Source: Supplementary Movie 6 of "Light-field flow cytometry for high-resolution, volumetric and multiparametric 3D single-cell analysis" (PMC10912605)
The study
The authors build an imaging flow cytometer on an epi-fluorescence microscope with a 100x, 1.45 NA oil objective. Cells are carried through a microfluidic channel, focused into a narrow stream by faster side flows, and lit by pulsed (stroboscopic) laser light to limit motion blur. A microlens array can be used to record light-field images for 3D reconstruction; ordinary wide-field images are also recorded.

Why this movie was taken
It is the wide-field view of spleen cells from adult C57BL/6J mice; the next movie is the light-field view of the same kind of sample. The cells were stained with wheat germ agglutinin (WGA), which labels the membrane, then fixed, so they are not alive. They were introduced at about 600 cells per second. There is a single panel, labelled 'Wide field', shown in a dark green-cyan tint; the meaning of the tint is not stated for this movie. The printed clock runs from 0.000 to 0.095 s; the camera ran at 200 frames per second. Scale bar 10 µm.

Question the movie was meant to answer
What do membrane-labelled spleen cells look like in ordinary wide-field imaging as they flow through the field of view?

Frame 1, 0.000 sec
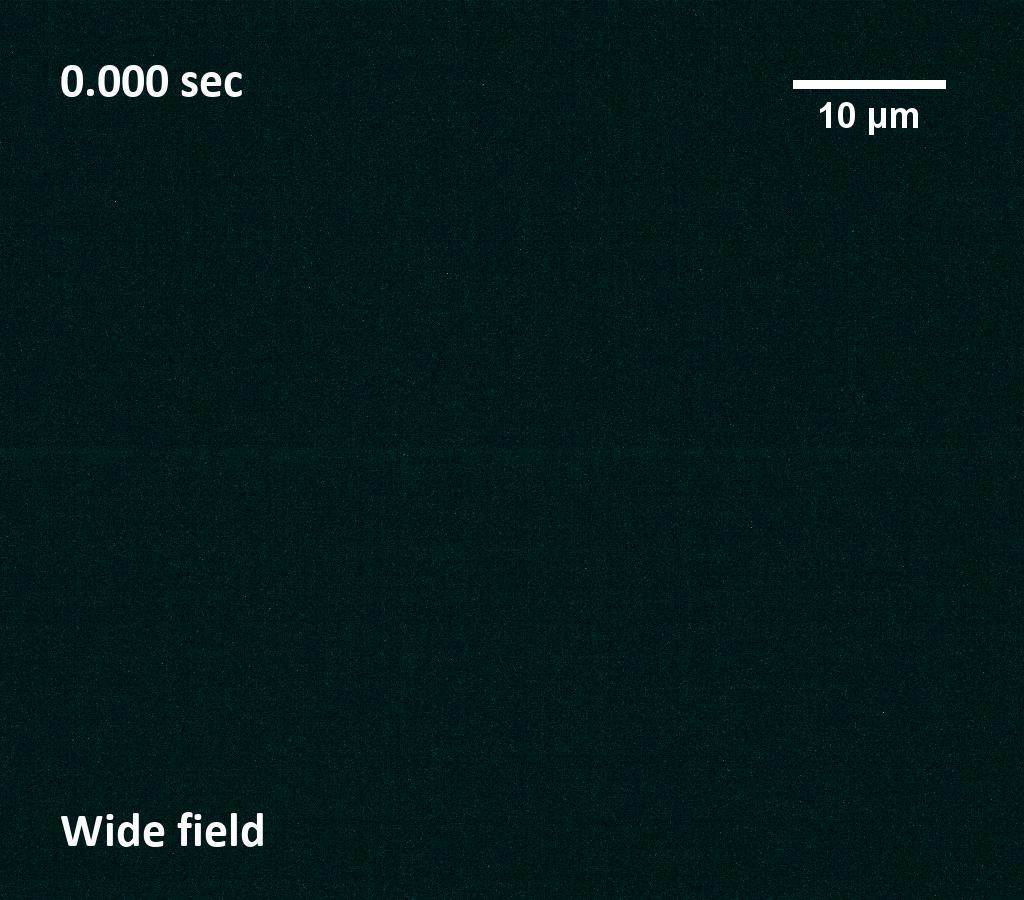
The sample is a suspension of single cells from adult mouse spleen, an organ that filters blood and houses immune cells. Splenic suspensions are generally dominated by small, round B and T lymphocytes with thin cytoplasm around a large nucleus, alongside fewer macrophages, dendritic cells and granulocytes, plus red cells if these were not removed. WGA binds sialic acid and N-acetylglucosamine on surface glycoproteins and glycolipids, so its signal should trace each cell's sugar coat and plasma membrane, but it does not identify cell type. Because the cells were stained and then fixed, they cannot crawl, signal or remodel their membranes; shape and label pattern record their state at fixation, and movement comes from the flow. The movie asks how much of that surface a wide-field view reveals, given that light from membrane above and below focus is added to the image.

No cell is in view now: the field, about 65 µm across, and its close-up hold only faint, uniform background, with no rim or cell-sized glow. At 600 cells per second, about three cells pass per 5 ms frame interval on average, but each brief flash catches only those then in view. The stream is therefore probably in a gap between randomly spaced cells.

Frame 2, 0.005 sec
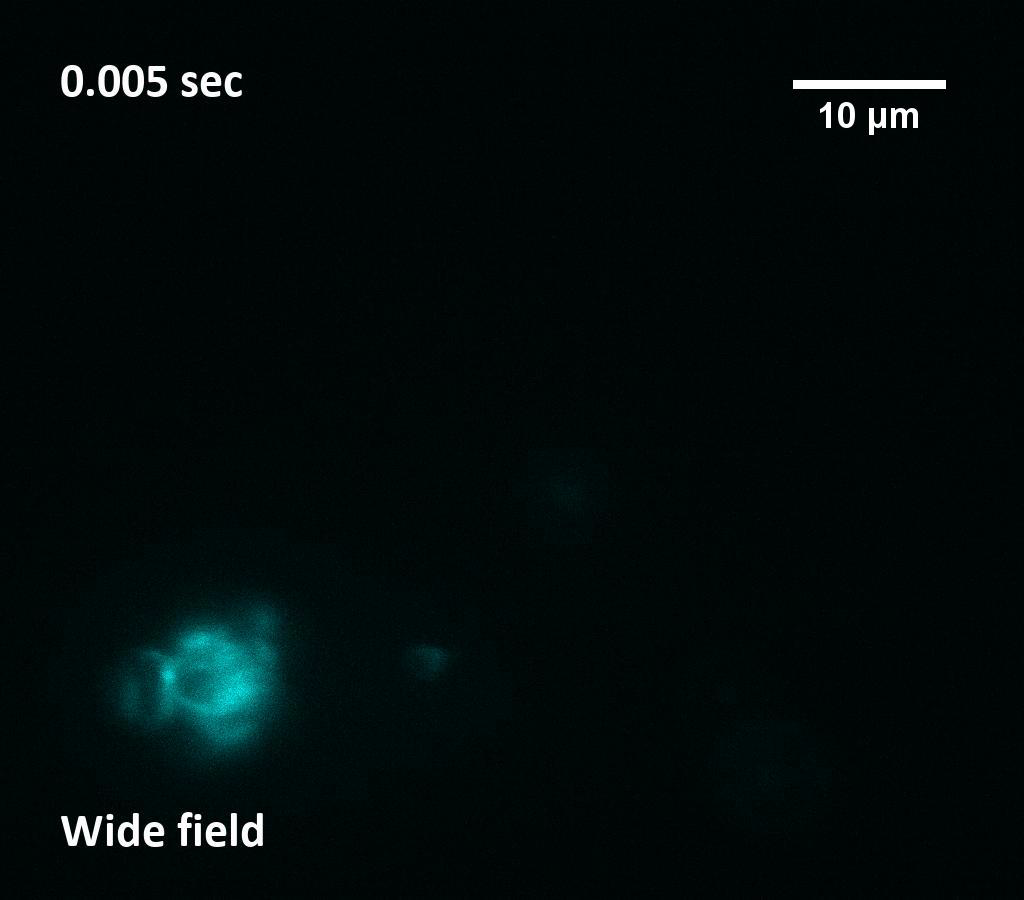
The flow has carried a strongly WGA-labelled cell or small cell cluster into view, its shape preserved by fixation. The main body is about 7 by 10 µm, with lumpy, uneven label around a dim pocket roughly 3 µm wide. The pocket is probably interior that the lectin barely stained, though it is small for a whole lymphocyte nucleus. The lumps could be membrane folds, blebs or adhering fragments, and light from above and below focus blends them together.

A dimmer, ring-like body about 4–5 µm across abuts one side, and the label is brightest where they meet. Two apposed membranes seen edge-on would add their signal there, so this is probably a small cell, fragment or large bleb stuck to the main cell, rather than necessarily an immune contact formed in the spleen.

A separate particle of about 2.5 µm may be a platelet or debris. Two fainter, cell-sized glows are probably weakly labelled or out-of-focus cells.

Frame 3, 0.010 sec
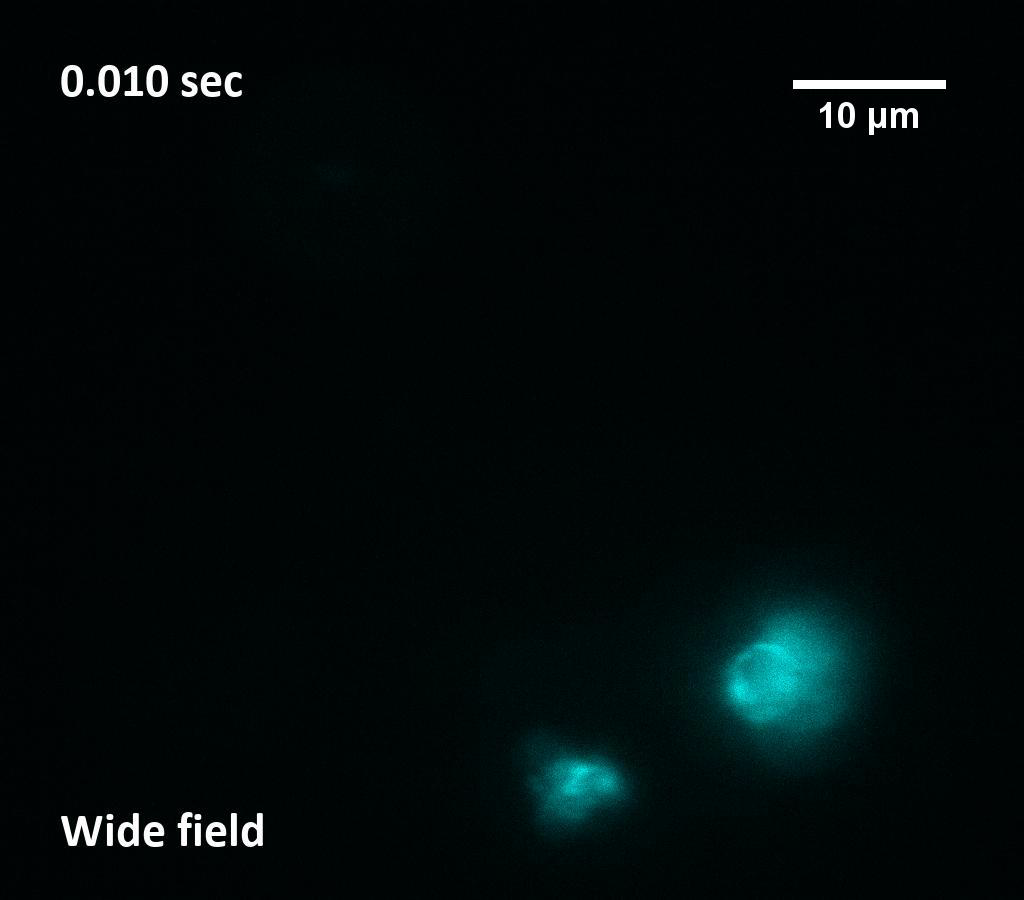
The flow has replaced the earlier cluster with two well-labelled bodies. Neither matches its shape, so these are probably new arrivals rather than the fixed cluster rotating.

The larger object carries a sharp WGA ring about 5 µm across, set off-centre against a diffuse glow that brings the whole to roughly 9 by 11 µm. The ring probably marks plasma membrane seen edge-on at the rim of a small lymphocyte or red cell, and the glow a second cell stuck to it above or below focus. One large cell with a sharply focused bulge could look similar, and this single view cannot separate them. A brighter patch on the rim may be a fold or a denser cluster of lectin-binding glycoproteins.

The smaller body, about 6 µm across, has no closed rim, only a bright, crooked ridge within ragged label. It is probably a crumpled or damaged cell, or a membrane fragment, perhaps from tissue dissociation.

A third, very faint body shows as an even disc about 13–14 µm across with a small central spot, probably a cell or particle far from focus.

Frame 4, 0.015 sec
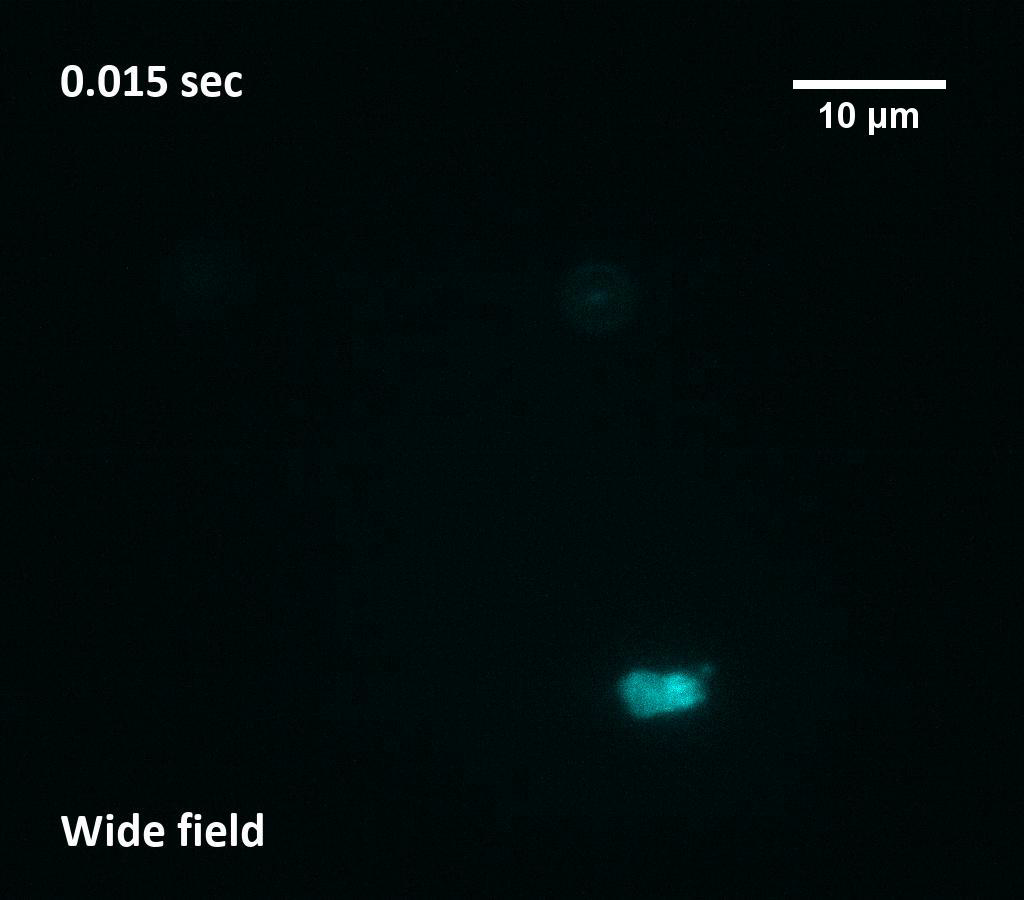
The flow has cleared both earlier bodies and brought in a smaller WGA-labelled one, probably a new arrival, since it has neither the previous rim nor the crooked ridge. It measures about 6 by 3 µm, too thin for an intact round lymphocyte. Its edge is crisp and the lectin signal fills it without a dim interior, so there is no sign of a large nucleus excluding the stain. A red cell seen partly edge-on would fit, since mouse red cells are discs about 6 µm wide carrying sialic-acid-rich glycoproteins. A folded membrane fragment, shrunken dying cell or platelet clump is also possible. The brighter lobe at one end may be folded membrane or a second adhering particle, and the tiny tip beside it a bleb or attached vesicle.

A very faint ring, about 4.5 µm across with a central spot, could be a weakly labelled cell, but a small particle out of focus gives the same pattern.

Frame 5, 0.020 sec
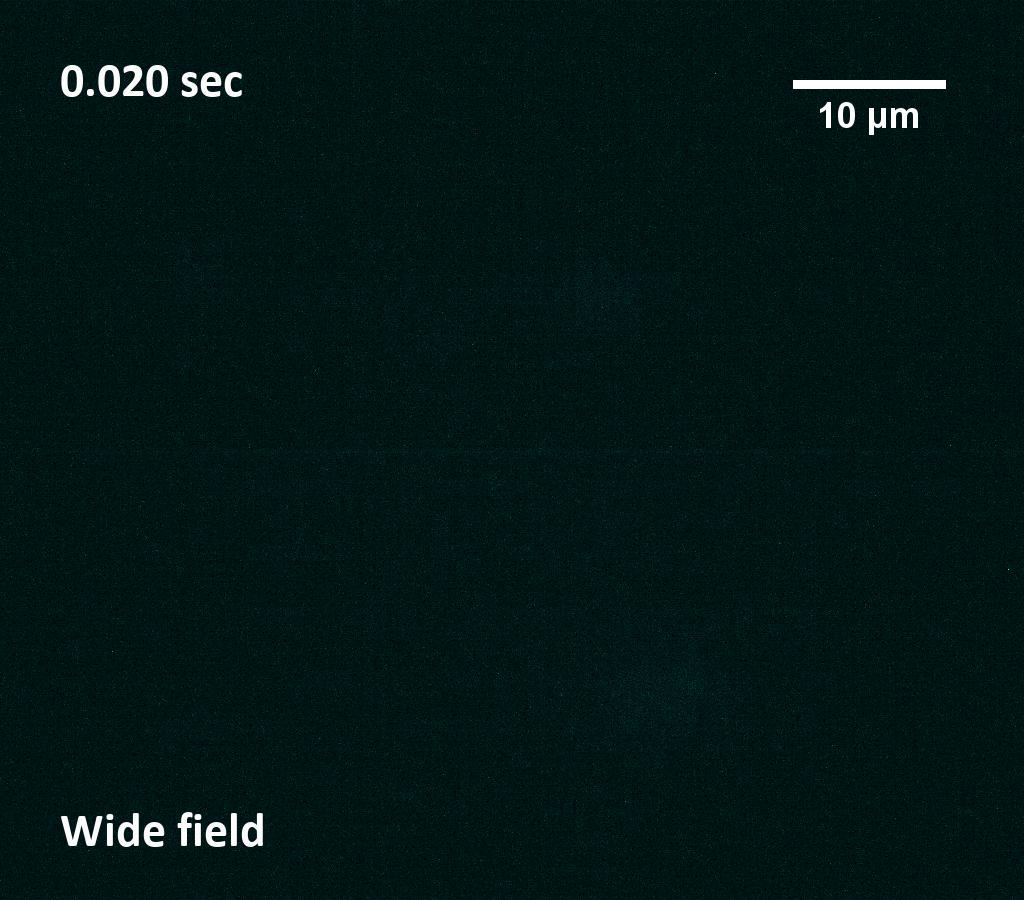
The flow has carried the narrow, well-labelled body out of view, and no clear new cell has replaced it. No WGA-marked rim, ridge or cell-sized body with a definite edge remains. The loss reflects transport, since a fixed body cannot disperse or shed its lectin-bound surface within 5 ms. To leave completely by even the nearest edge, it had to travel at least about 15 µm, or roughly 3 mm/s, and the true speed is probably much higher.

A barely detectable haze lies where that body was, and a weaker one near the former faint ring. Because both match earlier positions, they are more likely image carry-over than membrane left behind or dim new cells.

This is the second empty view in five, which fits randomly spaced cells that each spend less than one frame interval in the field. It says nothing new about the cells' surfaces.

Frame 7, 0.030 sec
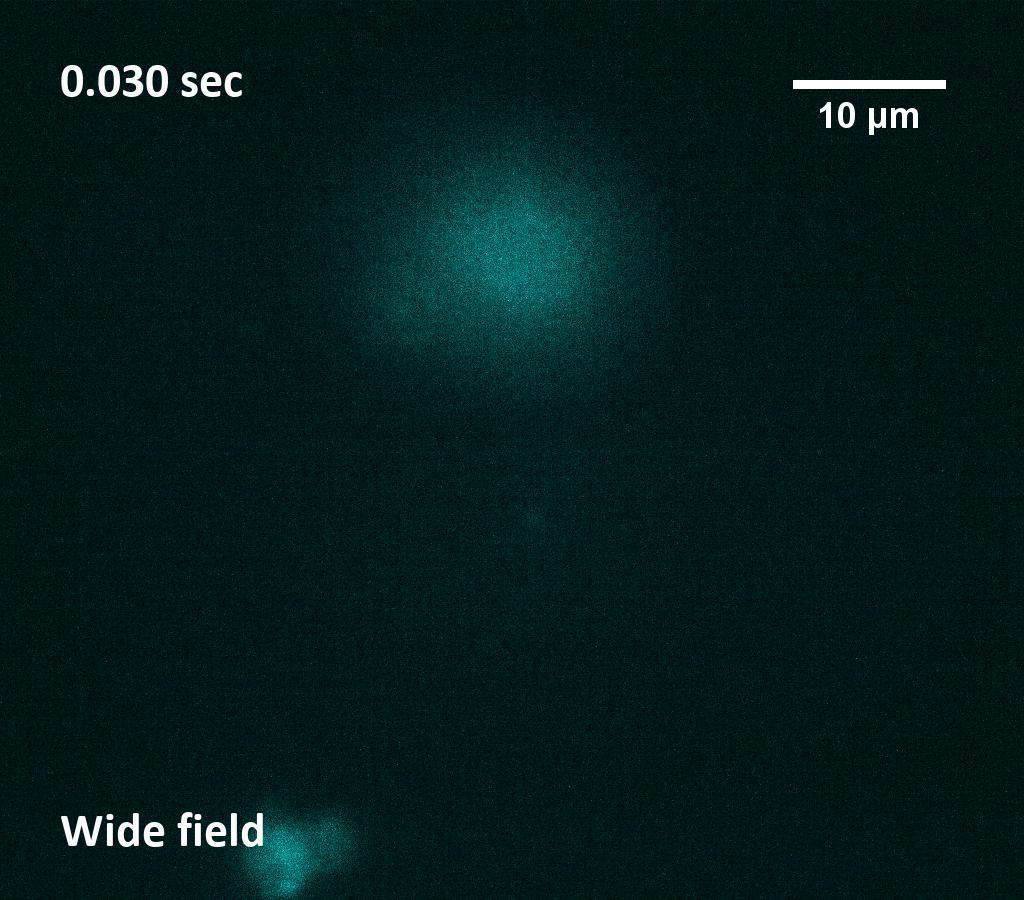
The flow has ended the gap, first carrying through a compact, WGA-bright particle about 2–2.5 µm across amid fainter, defocused glows, then replacing it within 5 ms with the two bodies now in view. The particle is too small for an intact lymphocyte and was probably a platelet, a membrane fragment or a clump of lectin.

The larger signal now is a smooth glow, about 10 µm across at its core and fading out over roughly 20 µm, with no rim. It is probably one or more well-labelled cells far from focus, so this spread overstates their size. A dimmer shoulder on one side suggests an attached second cell, though a single irregular cell could blur this way.

A sharper, lobed body, cut off by the field edge, has a main part about 4–5 µm wide and a dimmer bulge of about 3 µm. Small adhering cells, platelets or a blebbed, fragmenting cell would fit. Bodies at such different focus suggest that the stream still has appreciable depth.

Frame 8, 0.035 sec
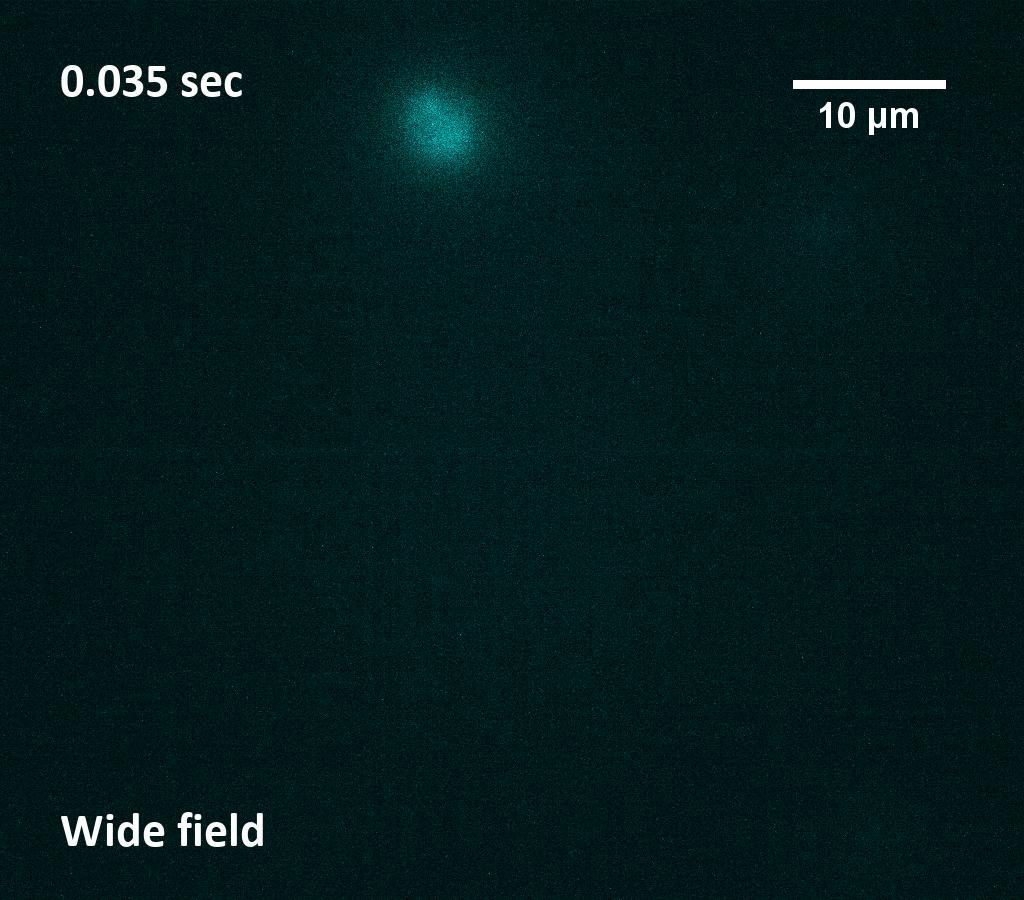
The flow has swept both earlier bodies away and brought in a single, more compact WGA-labelled one. It is probably a new arrival: to be the former broad glow, that cell would have had to shift only about 10 µm in 5 ms while also moving markedly toward focus, which smooth laminar flow makes unlikely.

Its bright core is about 5–6 µm across and fades over a halo of roughly 9–10 µm. A small lymphocyte or a red cell lying moderately out of focus would fit, but the lectin does not distinguish them. The core is slightly oblong and uneven, without a rim or dim centre. Out-of-focus membrane from the near and far faces probably fills in the middle, so this does not show that the interior is stained.

This intermediate blur supports the idea that cells travel at different depths. A barely visible glow to one side could be a dim or far-defocused cell or particle.

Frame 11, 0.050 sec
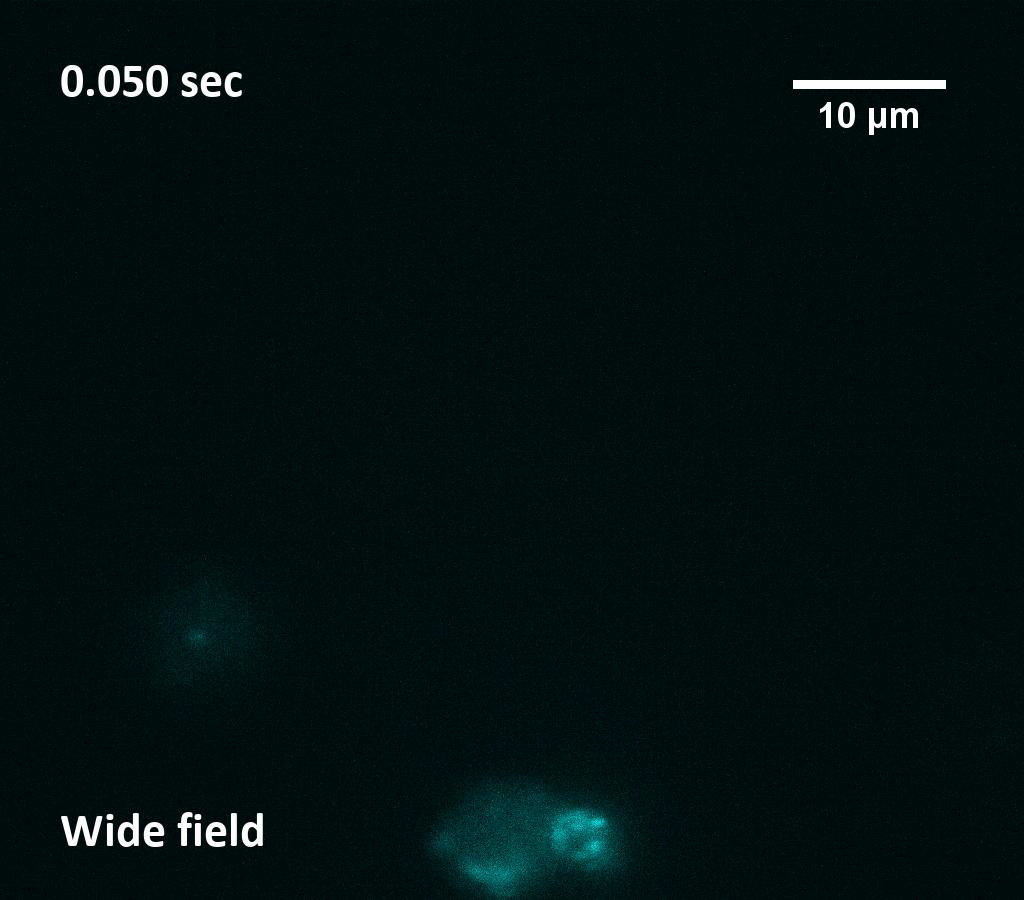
The flow has brought through several separate bodies, ending with an asymmetric pair that is probably two cells stuck together, or a cell with a large fragment or dying cell attached. The larger partner, about 8 µm across, has a dim, diffuse WGA signal with a bright patch near one edge. The smaller, about 4 µm, carries a much brighter, beaded ring around small dim pockets. The beads may be folded membrane or clustered glycoproteins, or lectin taken up before fixation. Overlap in projection is also possible.

At 0.040 s, a round cell about 7.5 µm across, cut by the field edge, showed a traceable but uneven rim with one bright spot. That is the outline expected of a small lymphocyte, though WGA cannot confirm it. A dimmer, patchy body about 7 µm across shared that view, without a clear rim. By 0.045 s, both had gone and a broad, centre-bright disc was in view, probably another cell out of focus.

A faint glow with a central spot, lying well apart from the pair, resembles the earlier faint ring. It could be a dim cell or a defocused particle; this frame's darker display prevents comparing label strength.

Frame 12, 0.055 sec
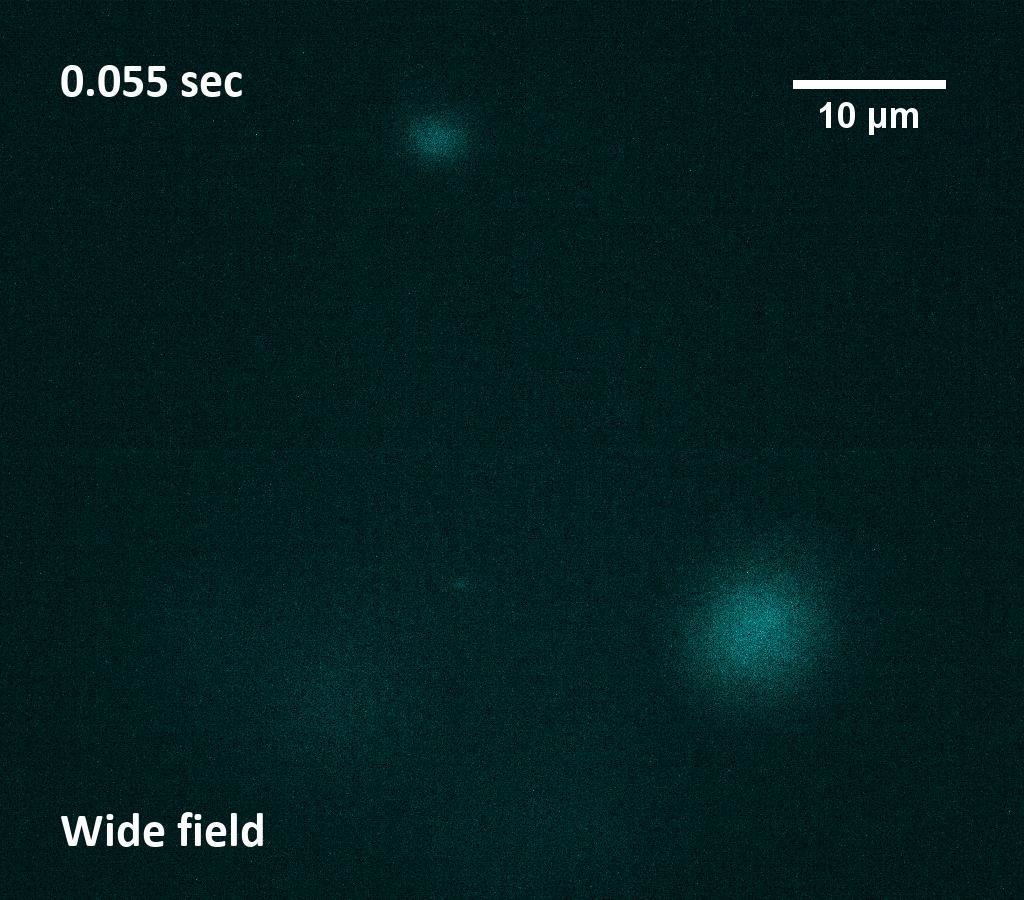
The flow has swept the attached pair out of view and brought in bodies that all lie away from sharp focus or are very small, so this moment reveals almost nothing of surface architecture. The largest is a round, WGA-labelled body whose signal peaks in a core about 6 µm across and fades over roughly 10 µm, with neither the partner nor the beaded ring of the pair. It is probably a new, out-of-focus lymphocyte or red cell, its membrane light blurred into a filled disc.

A smaller soft body, about 4 by 3 µm, could be a platelet, a shed fragment or a shrunken dying cell; any blur would make its true size smaller still. A speck about 1 µm long may be a membrane vesicle or a lectin aggregate.

The broad, very faint haze elsewhere could be a cell far from focus, although the part near the pair's former position may be image carry-over. The raised background suggests the display was rescaled, so label strength cannot be compared with the previous view.

